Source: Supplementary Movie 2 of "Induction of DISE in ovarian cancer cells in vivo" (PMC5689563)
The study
The authors put small RNAs with sequences from the CD95 ligand (CD95L) gene into human ovarian cancer cells, as lentiviral shRNAs or as siRNAs, and follow the cells in culture and as tumours in mice.

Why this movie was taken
It is part of the culture tests of an inducible shRNA. HeyA8 ovarian cancer cells carry the pTIP vector encoding shL3, a CD95L-derived shRNA, and receive doxycycline (Dox) to switch on its expression. Companion movies show the same cells without Dox and cells with a scrambled shRNA plus Dox. Single panel, grey phase contrast from an IncuCyte live-cell imager, 10x objective; no fluorescent marker is shown. The printed clock runs from day 1, 21:06 to day 13, 12:00; the paper does not state its zero point. Scale bar 300 µm; field 1.70 x 1.27 mm.

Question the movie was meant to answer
How do the number, shape and condition of the cells change, if at all, over the days in Dox?

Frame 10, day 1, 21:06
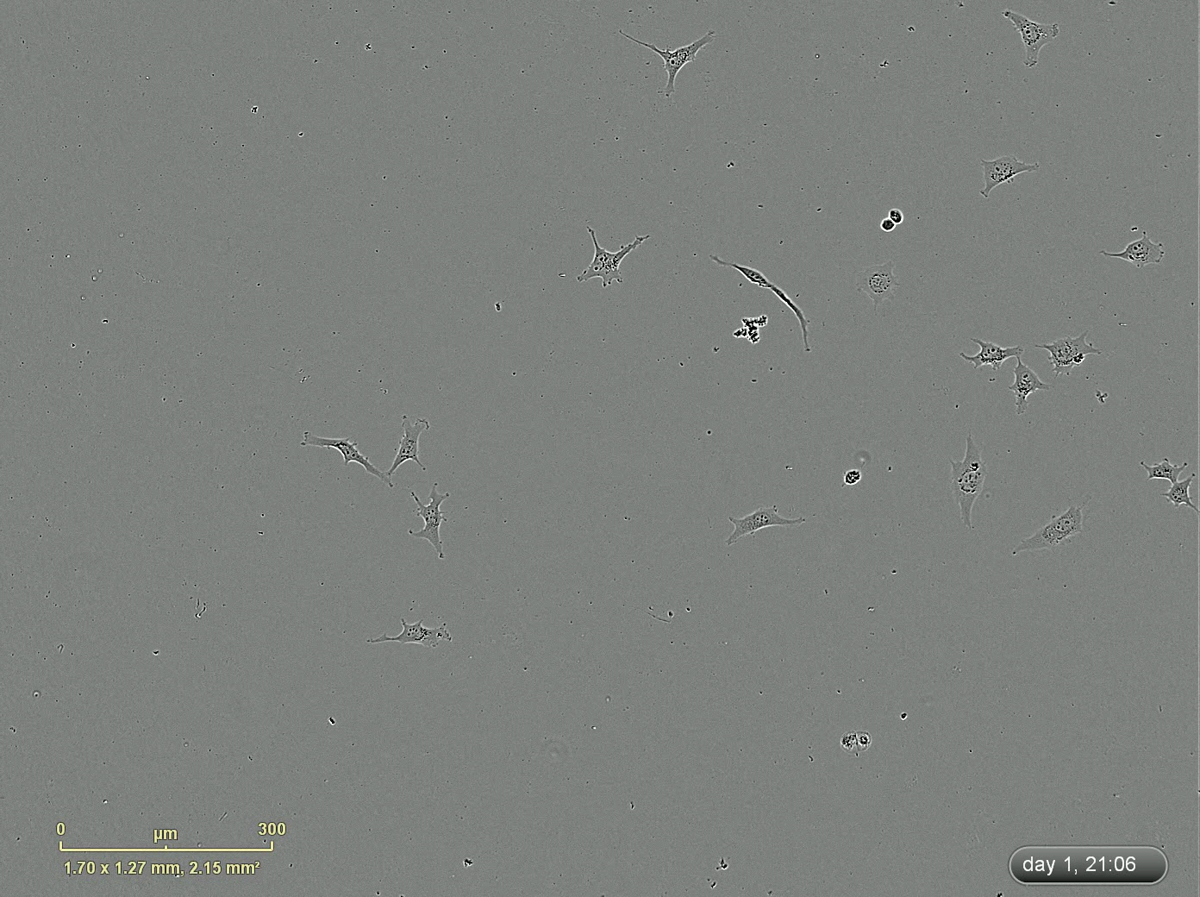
HeyA8 cells are adherent human ovarian cancer cells that crawl, flatten onto plastic and, when unperturbed, divide about once a day, rounding up for mitosis and respreading as two daughters. These cells carry an inducible shRNA. Doxycycline relieves Tet repression of the pTIP vector, the cell transcribes the shL3 hairpin, Dicer trims it, and the RNA-induced silencing complex uses one strand to repress matching mRNAs. Those could include CD95L itself, or unrelated transcripts that match only its short seed region. Days in Dox will test whether the cells can keep proliferating and surviving with this RNA on board. Neither the shRNA nor its targets can be seen here, so shape and number are the readout.

So far the cells are still multiplying: roughly twenty are attached in 2.15 mm², up from about seven at clock zero, too sparse for crowding to limit growth. Most look viable: thin, well spread, polygonal or spindle-shaped. Several sit in twos and threes, probably recent sisters. The touching pair of bright-rimmed spheres stands where one spindle lay three hours ago, so it is probably two daughters. A cluster of granular knobs has replaced another spread cell just as quickly; blebbing in late mitosis or death would both fit. A dimmer doublet near the lower edge rounded by 12:00 and never respread, so it is probably dead.

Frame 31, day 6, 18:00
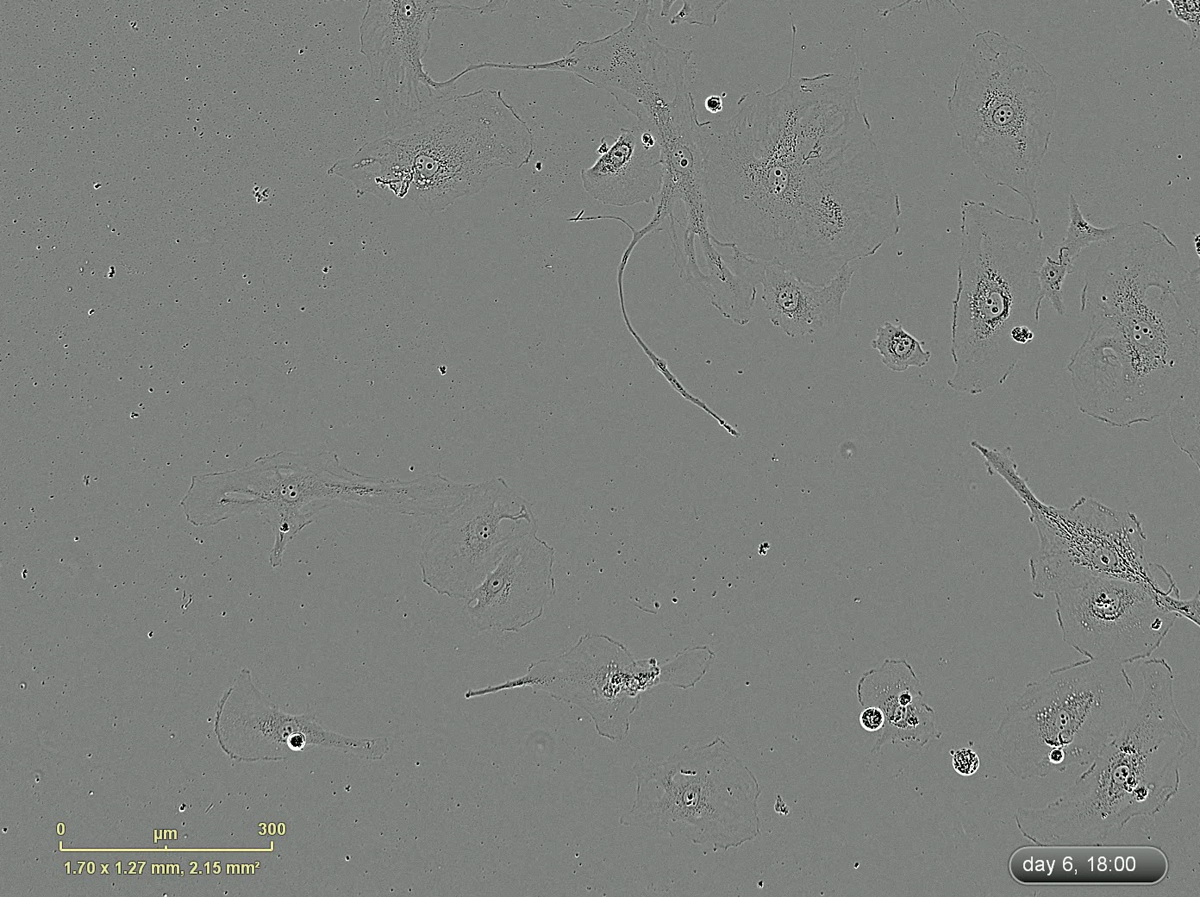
Over nearly five days the HeyA8 cells first keep dividing, then stop, while each survivor goes on growing. The bright pair and the knobby cluster of day 1 each give way to two spread cells within three hours, so both were probably mitoses. Attached cells reach some 30-35 by days 3-4; the number then levels off and slips to about 25-30. From about day 4 the cells flatten, and granular remnants collect, so arrest and some death probably both contribute. Daily division would have multiplied them about thirty-fold.

The survivors span 150-200 µm, several times their earlier area, with very thin, broad margins and granules and vacuoles packed around the nucleus. Growth uncoupled from division would produce this, either by cell-cycle arrest with a senescence-like state or by failed mitosis or cytokinesis leaving polyploid cells; DNA content is not visible. Long, thin tails suggest poor rear release.

Several bright, granular spheres are probably dying cells. Companion cells without Dox nearly cover their field by this clock time, and scrambled-hairpin cells in Dox, though seeded more densely, cover theirs. Dox or hairpin expression alone therefore does not stop growth, and shL3 silencing genes needed for division would fit.

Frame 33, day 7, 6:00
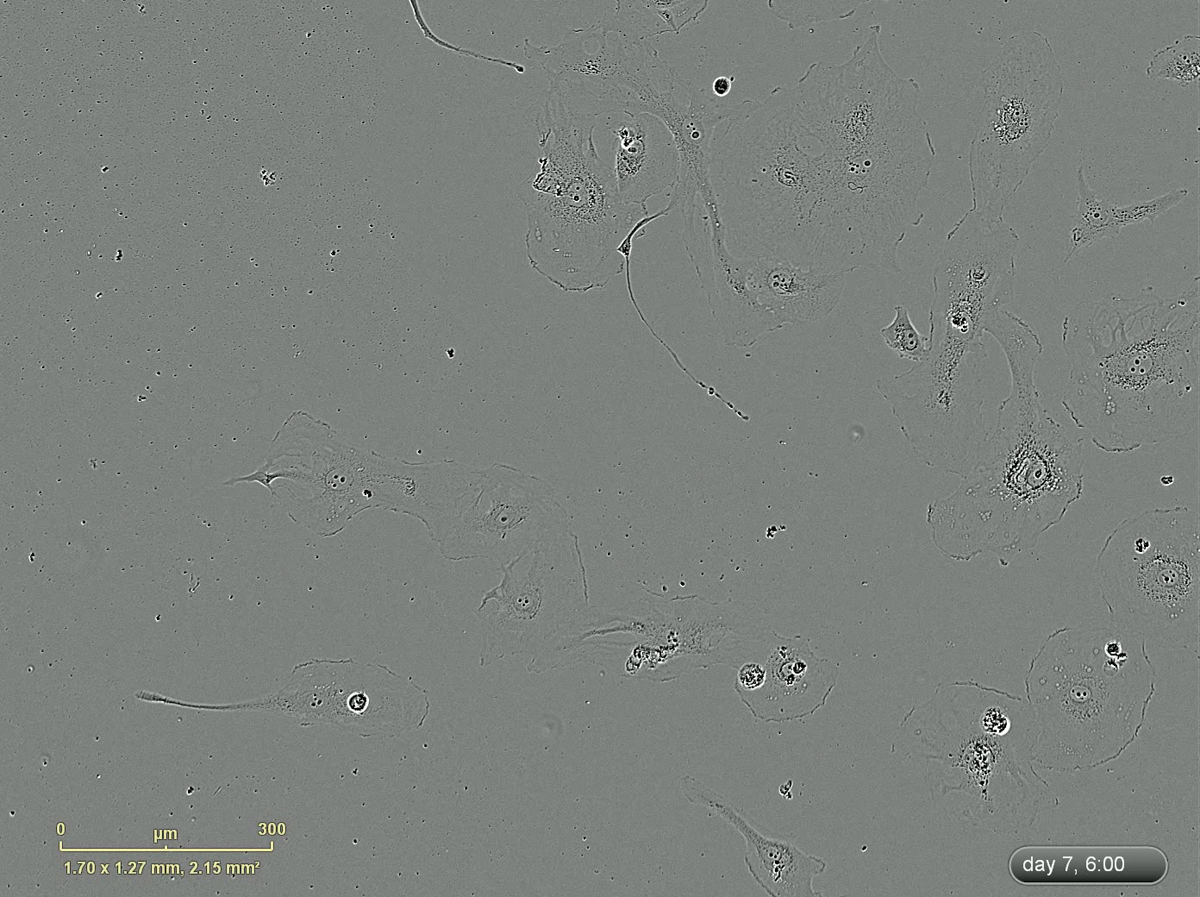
Over these twelve hours the population gains no cells, but the HeyA8 cells remain alive and motile: still 25 to 30 attached, still huge and flat. Their actin and adhesion machinery clearly works. The cell with a trailing strand at lower left reverses polarity, passing through a two-ended shape before a new lamella forms opposite the old front. Another, drawn into a spindle, respreads as a fan within six hours and crawls about 100 µm. The block therefore lies mainly in proliferation, not in attachment or movement.

Near the top right corner a flat cell with one nucleus gave way, around midnight, to a touching pair of bright, rounded bodies fringed by retraction fibres; now one flat cell occupies the place. A mitosis whose daughters failed to separate is the likeliest reading, although granules hide how many nuclei it has and an incoming neighbour is not excluded. Some cells, then, may still enter division without completing it.

The granular spheres keep their form for twelve hours, far longer than a normal mitosis, so they are probably dead remnants. Crawling cells carry some along, perhaps stuck on top or partly engulfed.

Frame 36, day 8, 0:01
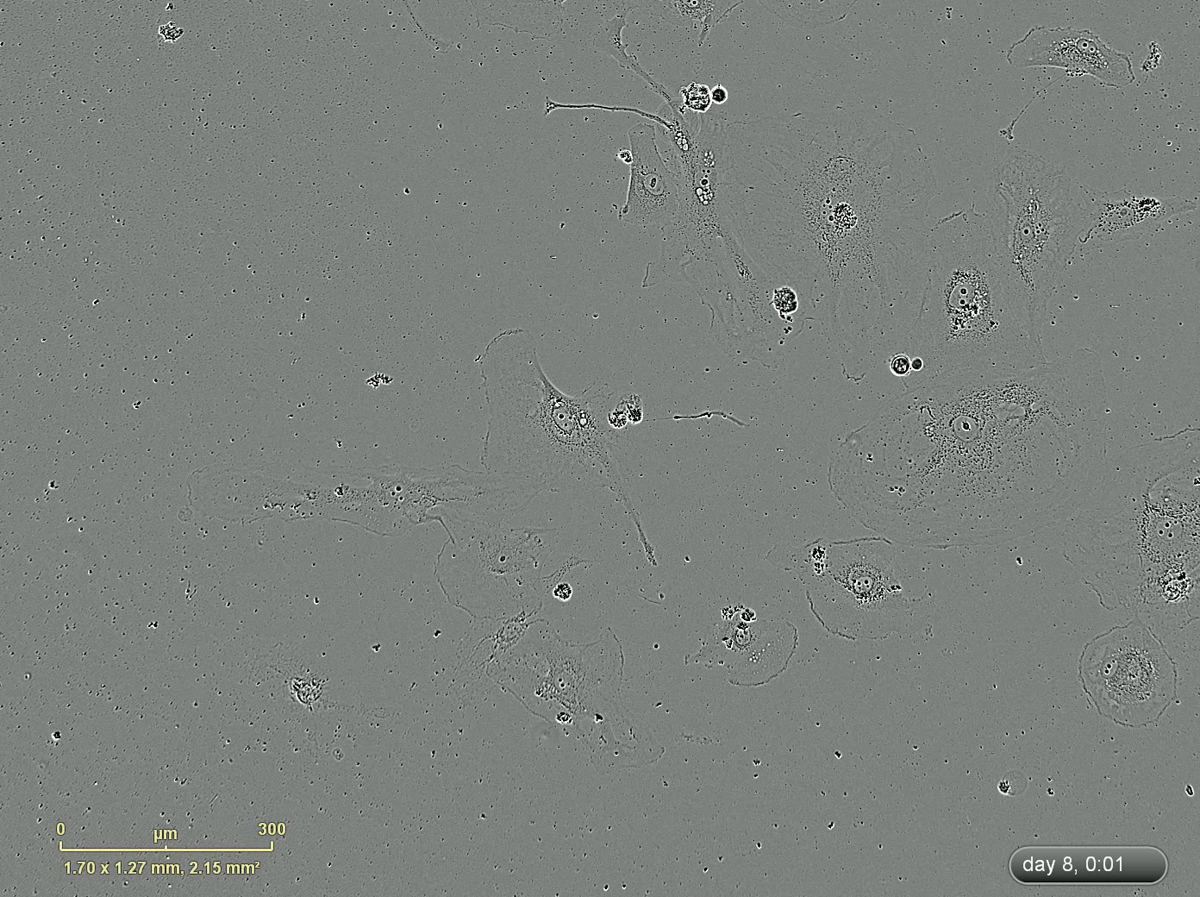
The HeyA8 population is now losing cells as well as failing to expand: roughly 22 to 25 remain attached, though some may simply have left the field. A flat cell left of the large central-right cells shrinks and gives way to a lumpy sphere, and at lower left the polarity-reversing cell shrivels into a granular heap. Such shapes suit death better than mitosis, although death type and caspase activity cannot be read here. The small cell beside the large central-right cells contracts by midday, breaks into knobs by 18:00 and at midnight is a smooth granular sphere with a smaller dark body; dying and reversible blebbing both fit. Earlier I put the block mainly in proliferation; survival is clearly failing too.

Survivors keep enlarging. One now spreads over some 350-400 µm, if its faint margins belong to a single cell. The top-right cell that rounded into a pair on day 7 now clearly holds two nuclei side by side and crawls about 150 µm. It therefore probably attempted mitosis and failed at cytokinesis, one route to large, polyploid cells. A migrating cell tore off its tail, leaving the strand on the plastic, so rear release remains poor.

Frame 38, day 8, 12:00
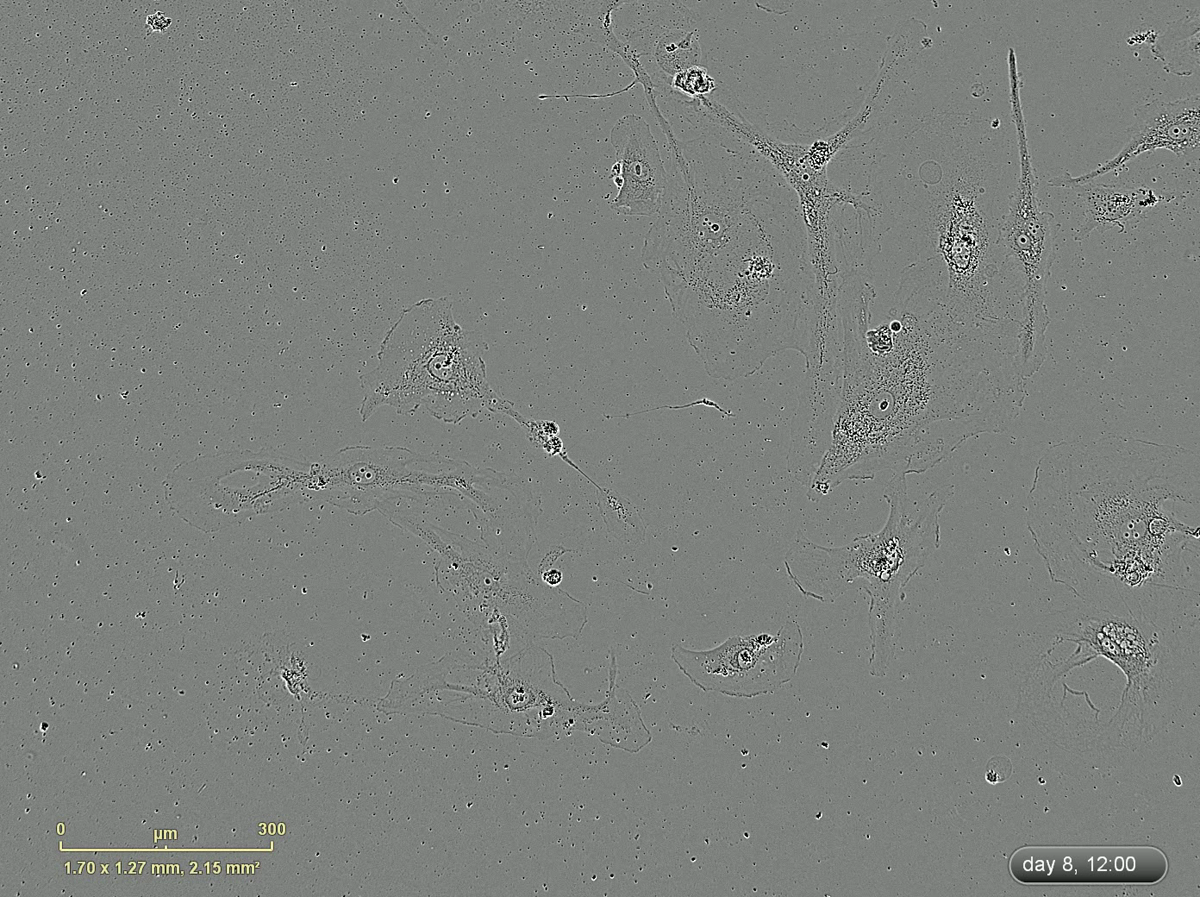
The HeyA8 cells are still not multiplying, with no convincing division and about 20 attached, but the survivors remodel vigorously. The giant cell narrows around one nucleus by 6:00 and spreads again by noon, supporting the view that its faint margins belonged to one cell. That nucleus is some 40 µm long, which favours re-replication or mitotic slippage over failed cytokinesis, although nuclei can also flatten as cells spread.

The broad cell above it draws into a three-armed form, and the binucleate neighbour, still carrying both nuclei side by side, becomes a spindle over 400 µm long. Actomyosin is probably pulling in edges while old adhesions hold the tips.

The disc-shaped cell at lower right fills with vacuoles by 6:00, then retracts one side into a concave edge; swollen endosomes, lysosomes or lipid would fit, as stress rather than proof of dying. The small rounded cell proves not to be dead: by 6:00 it has partly respread with the dark body still attached, and by noon it has drawn in again to a granular clump over the giant cell's margin. The lumpy sphere loses its bright rim within a spreading cell, perhaps engulfed.

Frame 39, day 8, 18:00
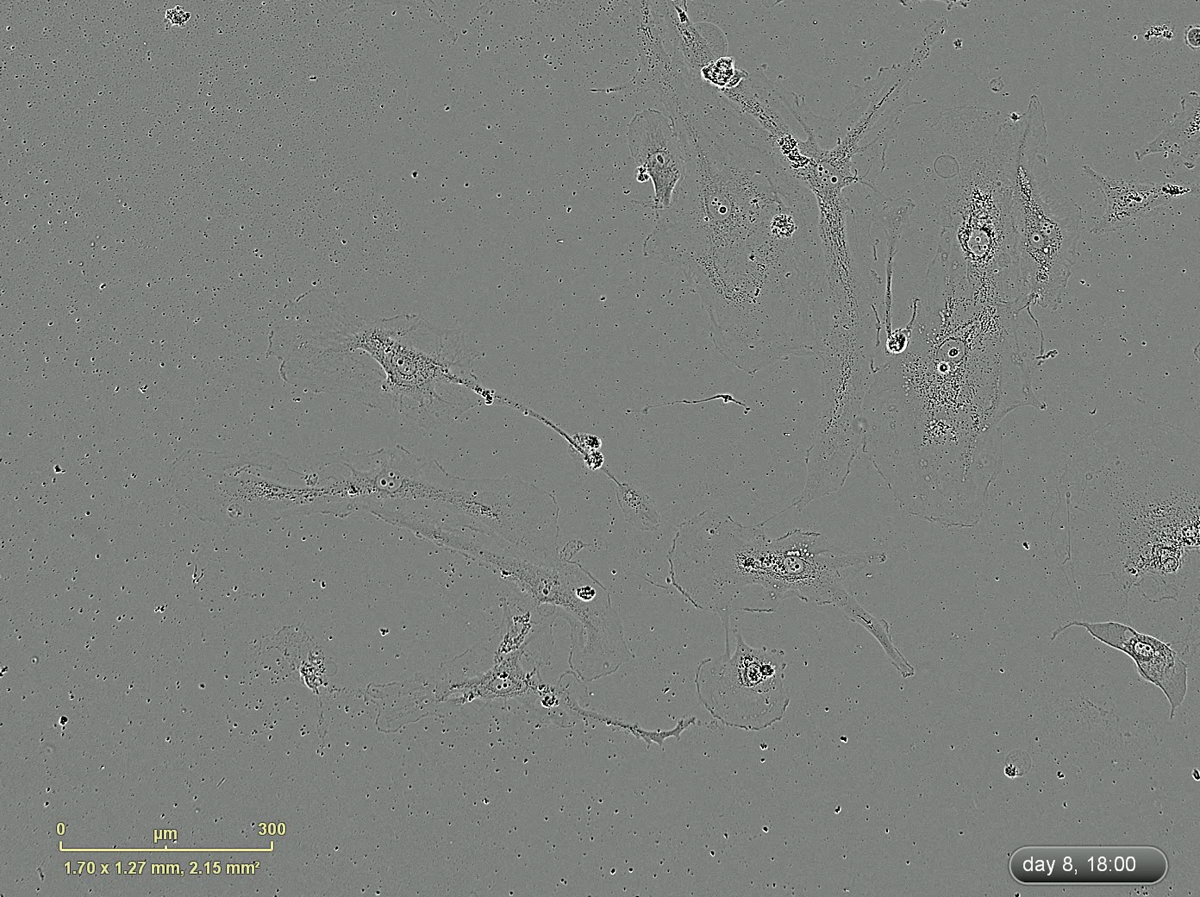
The HeyA8 cells spend these six hours moving and reshaping rather than multiplying. About 20 remain attached, and I see no convincing division. The three-armed cell below the giant cell gains a broad lamella and crawls about 160 µm, trailing an anchored arm. The fan-shaped cell at centre-left advances roughly 85 µm while its far tail stays fixed, so the link thins into a strand. Protrusion, probably Rac- and Arp2/3-driven, is clearly outrunning rear release, but release still happens: the long binucleate spindle pulls in one tip and shortens by about a quarter to a third.

The vacuole-filled cell at lower right, recognisable by its two-nucleolus nucleus, draws in its lamella to become a compact, smooth-edged spindle with few large vacuoles. Recovery from the stress or a terminal contraction would both look like this.

The giant cell apparently carries the dark body to beside its nucleus, while the small cell stays behind as a bright sphere held by long retraction fibres. Fibres that long suggest it pulled in from living adhesions rather than drifting as debris. The granular body I thought might be engulfed is compact and bright-rimmed again, which weakens that reading.

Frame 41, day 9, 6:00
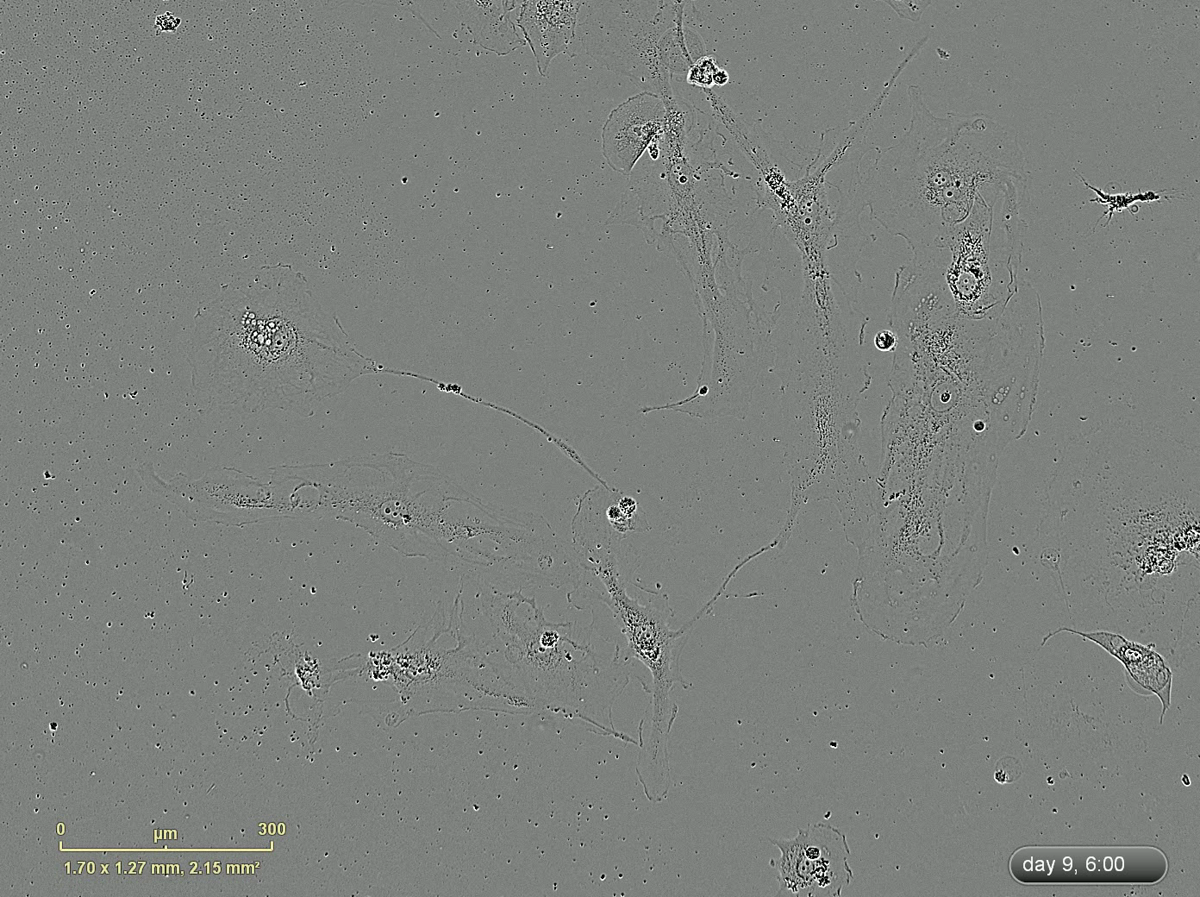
The HeyA8 population loses a cell outright in these twelve hours and still shows no convincing division. The thin cell near the upper right edge is spread at midnight, but by 6:00 it has collapsed into a dense, spiky remnant with retraction fibres pinned to the plastic. That suits death by shrinkage, perhaps apoptosis, more than mitotic rounding, which would give a smooth, refractile sphere. The compact spindle at lower right swells a clear blister along its concave flank by midnight and then hardly changes, so its contraction looks more like failing than recovery.

The others keep their motility. The three-armed cell below the giant cell crawls about 220 µm toward the lower left, and the disc-shaped cell below it travels about 250 µm, its granular bodies apparently riding along. The fan-shaped cell advances some 200 µm, drawing its still-anchored tail into a strand about 400 µm long. Bright vacuoles now crowd its nucleus, probably endosomal, lysosomal or lipid stress.

The giant cell narrows at midnight and respreads with one large nucleus, so it still neither divides nor dies. The vacuole-rich cell at lower left has become a granular heap with a long tail; it shifted leftward, so it may be alive but deteriorating.

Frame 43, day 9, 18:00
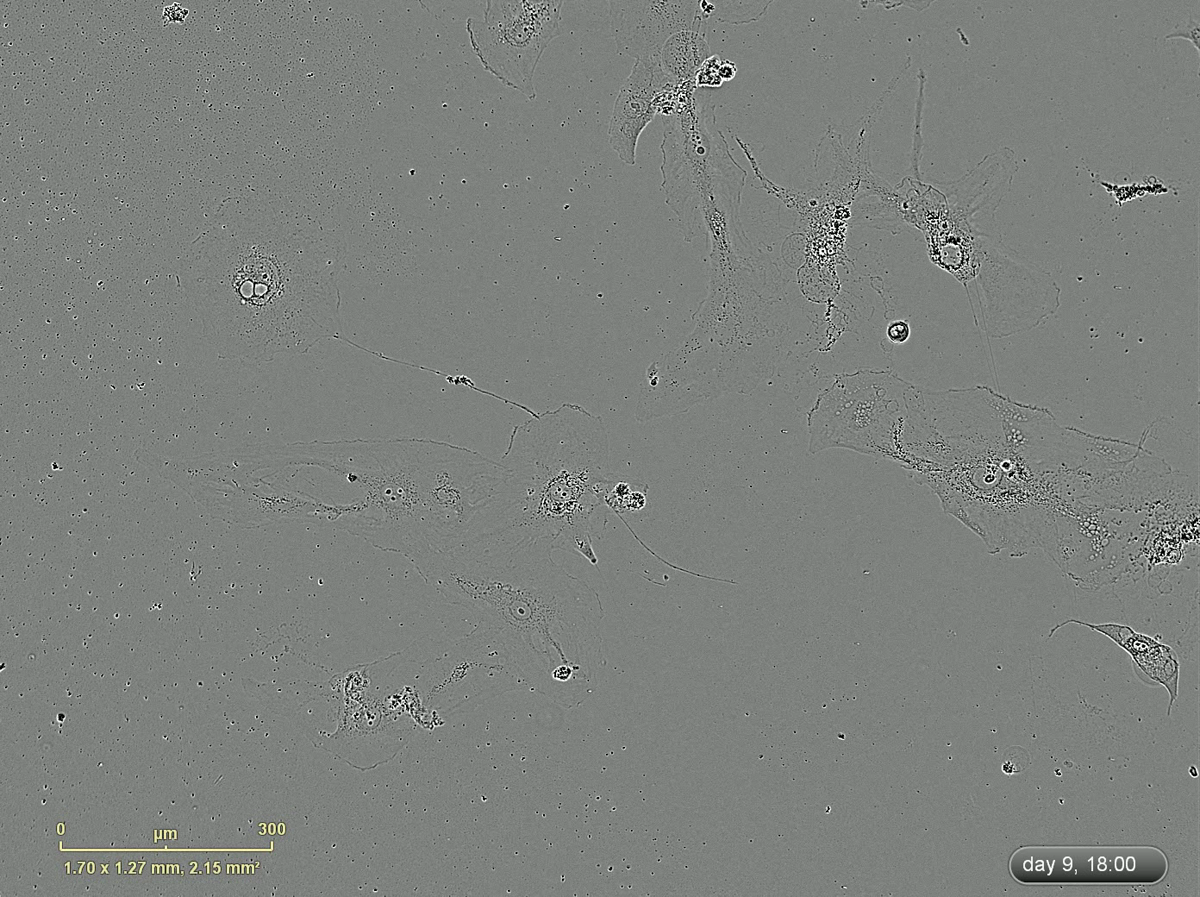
The HeyA8 cells still neither multiply nor stop moving: fewer than 20 remain attached, with no convincing division, and the cell near the lower edge crawled out of the field rather than dying. The giant cell turns its long axis by roughly 90 degrees and meets the granular cell at the right edge, where their margins cannot be separated. The three-armed cell below it reverses polarity, travels about 250 µm up and left, and leaves a fine retraction fibre.

The upper three-armed cell fares worse. Its lower arm breaks into a beaded strand by noon, and its body contracts into a vacuole-crowded mass with rounded, thin-edged lobes. These are probably large blebs, where membrane lifts off a weakened cortex, so it may be failing. To its right the former long spindle still shows two nuclei at noon and crowds against a vacuole-filled neighbour.

In the fan-shaped cell, many small vacuoles give way to two large ones beside the nucleus, suggesting fusion of endosomes or lysosomes. It remains well spread. The spiky remnant never respreads, and the blistered spindle at lower right keeps its outline and place for twelve hours, so both are probably dead.

